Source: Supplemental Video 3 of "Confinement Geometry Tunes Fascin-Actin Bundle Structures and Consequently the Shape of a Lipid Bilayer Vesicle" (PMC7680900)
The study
A cell-free reconstitution. The authors enclose purified actin and the crosslinker fascin, in some experiments with a second crosslinker, α-actinin, inside giant unilamellar vesicles (GUVs, lipid bilayer sacs), and examine the actin structures that form and the vesicle's shape.

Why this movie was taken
To follow one vesicle containing a single fascin-actin bundle while it is exposed to 488 nm light, which is also the imaging light. Fascin/actin molar ratio is 0.1 (5 µM actin, 0.5 µM fascin); no α-actinin is listed for this movie. Single greyscale panel showing actin only (10% of the actin carries ATTO 488; brighter means more labelled actin). The membrane is not shown, so the vesicle outline can be judged only from actin signal inside it. Spinning disk confocal, 60× objective, 500 ms exposure, 2 frames per second; printed clock runs from 0 to 120 s. Scale bar 10 µm.

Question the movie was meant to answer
What, if anything, happens to the actin bundle and to the vesicle's shape during continued exposure to 488 nm light?

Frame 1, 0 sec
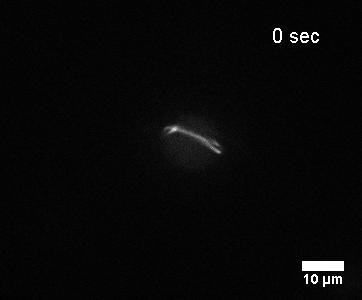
The system is a minimal cytoskeleton sealed in a lipid sac. Actin monomers polymerise into filaments, and fascin, a small monomeric crosslinker, ties neighbouring filaments side by side. In other work, fascin packs them into tight, parallel bundles, as in filopodia, that are far stiffer than a single filament; with this actin and lipid recipe such bundles can hold vesicles out of round or be kinked by the membrane (PMC8478941). With no motors listed, shape should reflect a contest: the bundle stores elastic energy when bent, while the membrane resists being pushed out through its tension and bending stiffness. The experiment asks whether 488 nm light, which the ATTO 488 dye absorbs, upsets that balance, for instance by damaging actin, fascin or lipid.

At the start, most of the visible polymer is gathered in one bundle about 15 µm long, which spans the vesicle from pole to pole. Faint haze, probably unbundled actin plus some out-of-focus signal, fills the lumen and is longest along the bundle, about 15 by 13 µm. The bundle's glare exaggerates this, but probably does not explain all of it, so the bundle seems to push its two poles outward. The shaft also arches more than 1 µm to one side, as expected if the membrane pushes back. Both ends fork, and one has a short hooked branch, suggesting that filaments or sub-bundles splay or fold back where they meet the wall. A bundle in this state may hold elastic energy.

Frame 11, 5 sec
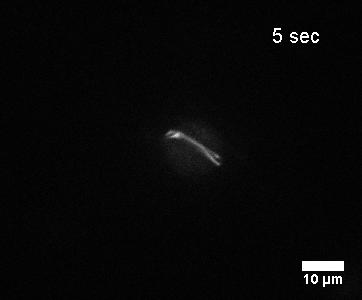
The bundle keeps its length and gentle bow through the first 5 s of light, so neither the fascin-actin structure nor the membrane's hold on it has visibly given way. The vesicle drifts by about 1 µm, whereas the bundle moves by nearly 2 µm and, from about 3 s, tilts by roughly 7 to 8°. The bundle therefore shifts relative to the haze as well as riding with it. With no motors listed, rolling of the vesicle or sliding of the bundle along the inner membrane are the likeliest causes; the featureless haze cannot separate them.

Its length stays near 14.8 µm and both forks persist, arguing against severing, unbundling or abrupt release of bending energy. The hooked end looks slightly more closed, but a small turn in depth could produce that. The lumen remains longest along the bundle, about 15 by 12.5 µm, and its long axis tilts with the bundle. This supports a bundle that props the vesicle out of round while the membrane confines it. Any photodamage has not yet reached a mechanically visible level.

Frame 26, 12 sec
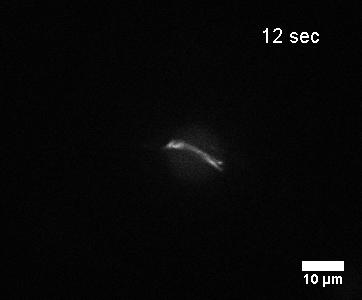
The fascin-actin bundle is still intact and held across the vesicle after 12 s of light, with no sign of severing, unbundling or a push through the membrane. It first tilts a few degrees further, to about 34° at 8 s, then swings back by roughly 11 to 12° by 12 s, returning close to its starting angle. This back-and-forth turn fits thermal or flow-driven rocking, of the vesicle or of the bundle against its inner wall, better than one-way turning or a sudden release of stored bending energy. The haze drifts by a little over 1 µm in the same time.

The bundle's arch perhaps deepens slightly by 12 s, but by only a few tenths of a micrometre, so thermal bending or a turn in depth could explain it. The hooked end looks more compact and the opposite fork's side branch changes angle, as expected if the splayed sub-bundles are turning in depth. The shaft looks dimmer and softer, yet the bundle's summed signal falls by only about 3% from 5 s, so spreading by slight defocus is likelier than loss of actin. The lumen is still stretched along the bundle, so the membrane is probably still loaded by it.

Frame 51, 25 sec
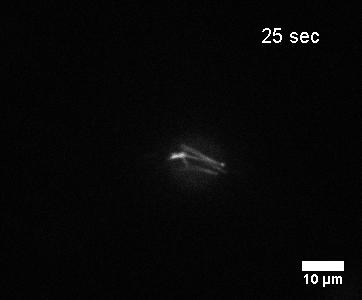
The fascin-actin bundle is failing mechanically: it kinks, then comes apart into thinner sub-bundles. Between about 16 and 19 s its smooth arch becomes a bend roughly 4 µm from the brighter end, while the long arm beyond straightens. A short strand shows past this bend at 18 s and again, clearly, from 21 s; a lower strand appears by 24 s, and by 25 s at least three strands are visible, up to about 3.5 µm apart. One appears to remain joined to the bright end; another hangs from it by only a short faint link. Turning in depth alone would not readily explain this.

Straightening is what released bending energy would produce, so the sharp bend was probably where stress concentrated and filaments broke. In other work, exciting dyes bound to actin makes reactive oxygen that severs filaments (PMC11957145); here it could damage actin, fascin or both, and loss of crosslinks would let strands separate. Without an unlit control, spontaneous buckling remains possible. The slight deepening at 12 s may have been early kinking. The vesicle is still longer along the bundle, but slightly less so, about 14.5 by 13 µm, as if the push on its poles is beginning to ease.

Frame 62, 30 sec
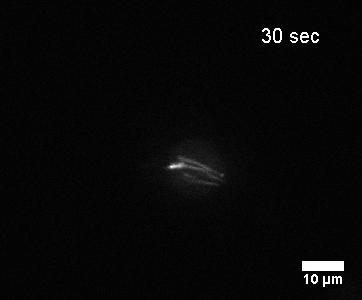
The broken bundle persists as a loose set of sub-bundles that move more freely than the single bundle did. Between 25 and 26 s the upper and lower strands swing together by roughly 15 to 30°, while the middle strand stays joined to the bright end; over the next 4 s they swing back. This reversible turn makes it motion, not further breakage: probably strands pivoting or rolling in depth, driven by thermal forces or fluid flow. Their shared swing suggests they remain coupled, perhaps through surviving crosslinks or contact with the same wall.

A short faint link repeatedly joins the bright end to the lower strand. The strands look straight at 26 s but gently arched by 30 s, consistent with bending against the membrane or a changed view. They neither disperse nor visibly shorten, so filaments within each probably stay bundled. The haze drifts about 1.5 µm with them. The vesicle remains longer along the strands, about 14.5 by 13 µm, so although split, the sub-bundles still reach from pole to pole and probably still prop it out of round.

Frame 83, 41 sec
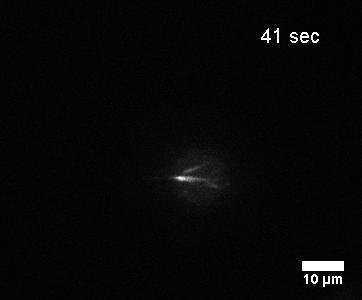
The broken bundle keeps rearranging as a fan of sub-bundles hinged near its bright end. By 34 s the upper and middle strands overlie each other in one line, either rejoined by surviving fascin or simply stacked in view, while the lower strand swings to meet that line at the far end. From about 36 s the line bends or steps sideways 7 to 8 µm from the bright end. The outlying piece of about 3 µm looks nearly detached at 39 s but linked at 37 s, so this may be a second weak point rather than a clean break.

By 40 to 41 s a strand about 5 µm long has appeared at a new angle near the bright end, most likely an existing one swinging into focus, not new growth. Other strands fade, but defocus or bleaching could explain that without depolymerisation. A small dot at the far pole, where the bundle's forked tip lay, stays against the wall, so a scrap of actin probably remains lodged there.

The vesicle drifts about 2.5 µm and is less stretched, about 14 by 13 µm, as expected if fewer intact strands push on both poles. A very faint line beyond the bright end is a weak displaced optical copy of the actin, not a membrane tube.

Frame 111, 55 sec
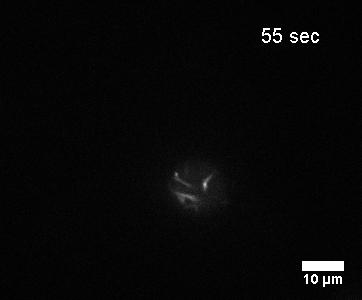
The fascin-actin bundle has gone from a hinged fan to several separate pieces, each turning largely on its own. The strand that appeared near 41 s moves away from the main cluster, foreshortens to a short rod by 45 s and is a compact bright spot from 46 to about 50 s. That is what a rod tipped nearly end-on would give, so this is probably tumbling in depth rather than depolymerisation or collapse. By 55 s the spot has opened into a kinked piece about 4 to 5 µm long, either one bent fragment or two joined or overlapping ones.

A second strand of similar length, with a bright dot at its end, comes into view near the wall from 51 to 52 s, probably by rotating into focus. The remaining cluster, about 6 µm long, splays widest near 46 to 48 s and then partly closes, so some crosslinks or entanglement probably survive there.

No strand now spans the lumen in this optical section, yet the vesicle stays slightly elongated, about 14 by 13 µm, with the small actin dot still at one pole and the cluster near the other. Strands above or below focus may still bridge it, or the membrane may relax slowly.

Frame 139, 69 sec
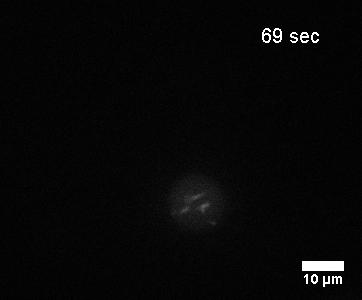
The vesicle now rounds up as the actin loosens into a scattered population of short bundle fragments. Its outline is still about 14 by 13 µm at 59 s but close to a 13 µm circle by 65 s, and stays so to 69 s. The actin scrap at one pole opens into a short rod at 57 s and fades at about 60 s, just as rounding begins. By 59 s at least five pieces lie apart. Relief of the last push on the poles would let membrane tension restore a sphere; a vesicle rolling its long axis out of view could look similar, but would not be expected to stay round.

Fragments still meet: from 61 to 64 s pieces line up into joined shapes up to about 9 µm long, then a Y that has shortened to 5 µm by 66 s. Brief contact, residual crosslinking or overlap in depth could explain this. By 69 s no piece exceeds about 5 µm. Pieces too short to span the vesicle need not bend to fit, and they reorient within seconds, as expected of thermal motion or flow.

Fragments are dimmer at 69 s while the haze is not. Filaments shed from bundles could do this, but defocus could contribute.

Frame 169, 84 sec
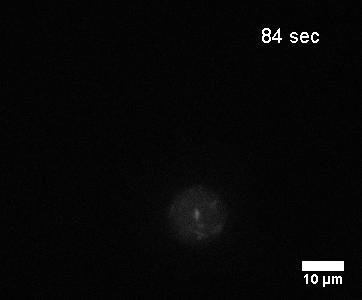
The bundle fragments keep tumbling and meeting, with no lasting return to a single bundle. Strands of 4 to 5 µm at 71 s give way to about five compact pieces scattered through the lumen at 74 s; by 76 to 77 s some overlap near its middle, and at 80 to 81 s a thin, straight strand of about 6.5 µm meets another in an inverted T. Such a strand may have been tilted in depth before, or two pieces may have lined up end to end. Residual fascin could hold such contacts briefly, but overlap in view would look the same.

By 84 s the long strand is gone and one brighter rod of about 3 µm remains, which fits tipping in depth better than shortening. Faint patches near the wall may be small or defocused fragments. The diffuse haze has begun to brighten, by about 10% since 69 s, while the fragments grow dimmer against it, as expected if they shed actin into the lumen, though a focus change could contribute. The haze stays round, about 13 µm wide, so without a spanning bundle nothing holds the vesicle out of round.

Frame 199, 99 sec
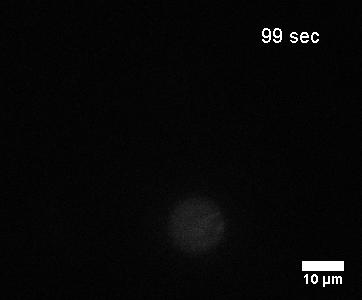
The actin is now close to an even haze in this optical section: by 99 s only a very faint strand of about 4 µm and a patch near the wall remain. Until then the fragments keep moving, with rods of about 3 to 4 µm lying near the wall at 86 to 89 s and roughly five smaller pieces scattered at 91 to 94 s. A rod of about 4 µm is clear at 96 s, looks short and kinked moments later, is about 4 µm again at 97 s and then fades within 2 s.

That is too fast for ordinary end-depolymerisation, which in other work removes a few subunits per second and would need minutes. The rod more likely turned and left the focal plane, or lost its crosslinks and scattered into single filaments too faint to resolve.

The fragments also become fainter overall: the brightest piece stands roughly half as far above the haze as at 84 s, although the haze itself has not dimmed. Bleaching of a shared dye should dim both, so bundles thinning as filaments leave is likelier, with defocus contributing. The haze, about 13 µm wide, drifts about 2.5 µm and stays round, so the vesicle appears intact.

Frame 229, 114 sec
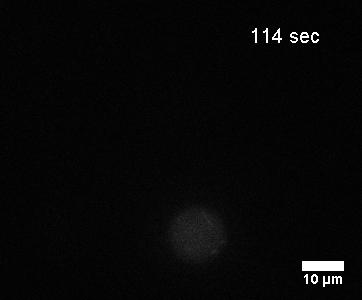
The actin has not broken down completely: thin bundle fragments survive, moving in and out of the optical section. A strand of about 4 µm is visible again by 100 to 101 s, and at 102 s two faint strands of similar length lie apart, so at least two pieces remain. A strand changes angle at 104 and 106 s, lies along the wall as a piece of 4 to 5 µm at 109 s, almost disappears at 111 s and is faintly visible again at 114 s. These returns favour loss of focus over dispersal for the near-disappearance at 99 s.

The strands are no shorter than before but stand only faintly above the haze, about half as far as pieces did near 91 s. Since the haze has kept its brightness, they have probably thinned as filaments left, although tilt and defocus also dim them. Surviving fascin probably still holds filaments together in such strands. They appear mostly in the same half of the lumen, perhaps lingering near the wall. The haze drifts about 2 µm but stays round and about 13 µm wide, and does not dim, so no vesicle deformation or leakage is evident.

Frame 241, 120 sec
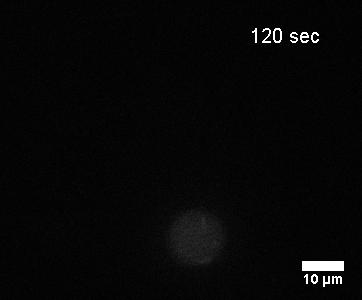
The vesicle ends the movie round, holding a few short, dim actin fragments and no spanning bundle. The lumen looks nearly even at 116 to 117 s, then by 119 s a strand of 3 to 4 µm lies on one side and a similar piece, with smaller dots, along the opposite wall. Several pieces in focus at once, on both sides, weaken the idea that fragments linger in one half. Their return within 2 s again fits tumbling through focus, with some fascin crosslinks probably surviving.

Over 120 s of light, the bundle kinked, split and scattered without visible reassembly. Photodamage to crosslinks or filaments is plausible, but there is no unlit control. Meanwhile the diffuse actin ended about a quarter brighter than it began, consistent with bundles having shed actin into the lumen.

The vesicle recovered its shape. It began about 15 by 13 µm, stretched along the bundle, and is now about 13 by 13 µm. A bundle of nearly 15 µm could not lie straight inside the present outline, so it must have been propping the poles outward, and the membrane relaxed once it was gone. The soft haze edge leaves the exact size uncertain.

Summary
Fascin ties actin filaments into a stiff bundle, which the vesicle membrane confines and bends while being pushed outward at the bundle's tips. At 0 s one gently arched bundle of about 15 µm, forked at both ends, spans the lumen, whose haze is stretched along it (about 15 by 13 µm). It stays intact through about 12 s, rocking back and forth while the vesicle drifts. Between 16 and 19 s the bundle kinks about 4 µm from its brighter end, and by 25 s it has split into at least three strands. These stay loosely hinged until about 41 s, probably through surviving crosslinks or entanglement, then become separate tumbling pieces by 55 s. The vesicle shortens gradually to about 14 by 13 µm by 41 s, and rounds up to about 13 by 13 µm between 59 and 65 s. From 57 to 96 s short fragments move, meet and separate without lasting reassembly, growing dimmer as the diffuse actin brightens. At 99 s almost none is in focus, but faint strands of 4 to 5 µm reappear from 100 s, and at least two remain near the end.

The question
The bundle breaks up during exposure and the vesicle rounds up. The bundle is continuous at 0 s, split at 25 s, in separate pieces at 55 s, and reduced to dim fragments by 84 and 120 s. Some disappearances are fragments leaving focus, and strands survive, so disassembly is extensive but not shown to be complete. The haze outline goes from a long-to-short ratio of about 1.2 to nearly 1.0. Glare from the bundle accounts for less than half of the initial elongation, and a 15 µm bundle could not lie straight in the final 13 µm outline, so the bundle probably held the vesicle out of round. Without a membrane label the exact outline is uncertain. Without an unlit control for this vesicle, light remains a likely but unproven cause.

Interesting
1. Rounding lags breakage: the bundle splits by 25 s, but the last elongation goes only at 59 to 65 s, as an actin scrap at one pole fades. Strands out of focus may keep bridging the poles, or the membrane may relax slowly. Fairly confident of the timing; the mechanism is a guess. Test with a membrane dye in a far-red channel and fast z-stacks.

2. The diffuse actin ends about 25% brighter than at 0 s, although total signal in the section falls by roughly a quarter, so actin probably leaves bundles for the lumen. Moderately confident, since a focus change could contribute. Test by summing actin signal through whole-vesicle z-stacks with bleaching correction, plus a soluble volume dye.

3. The bundle first kinks at one site after roughly 16 s without visible failure, then separates lengthwise. Damage may accumulate until bending stress breaks a weak point. In other work excited, actin-bound dyes sever filaments through reactive oxygen (PMC11957145). Yet in a companion movie α-actinin-actin bundles outlast 240 s of imaging with longer exposures, so failure may depend on fascin or on how stiff its bundles are. The sequence is fairly certain; the mechanism is a guess. Test with oxygen scavengers, varied light dose, labelled fascin, and actin carrying a far-red dye.

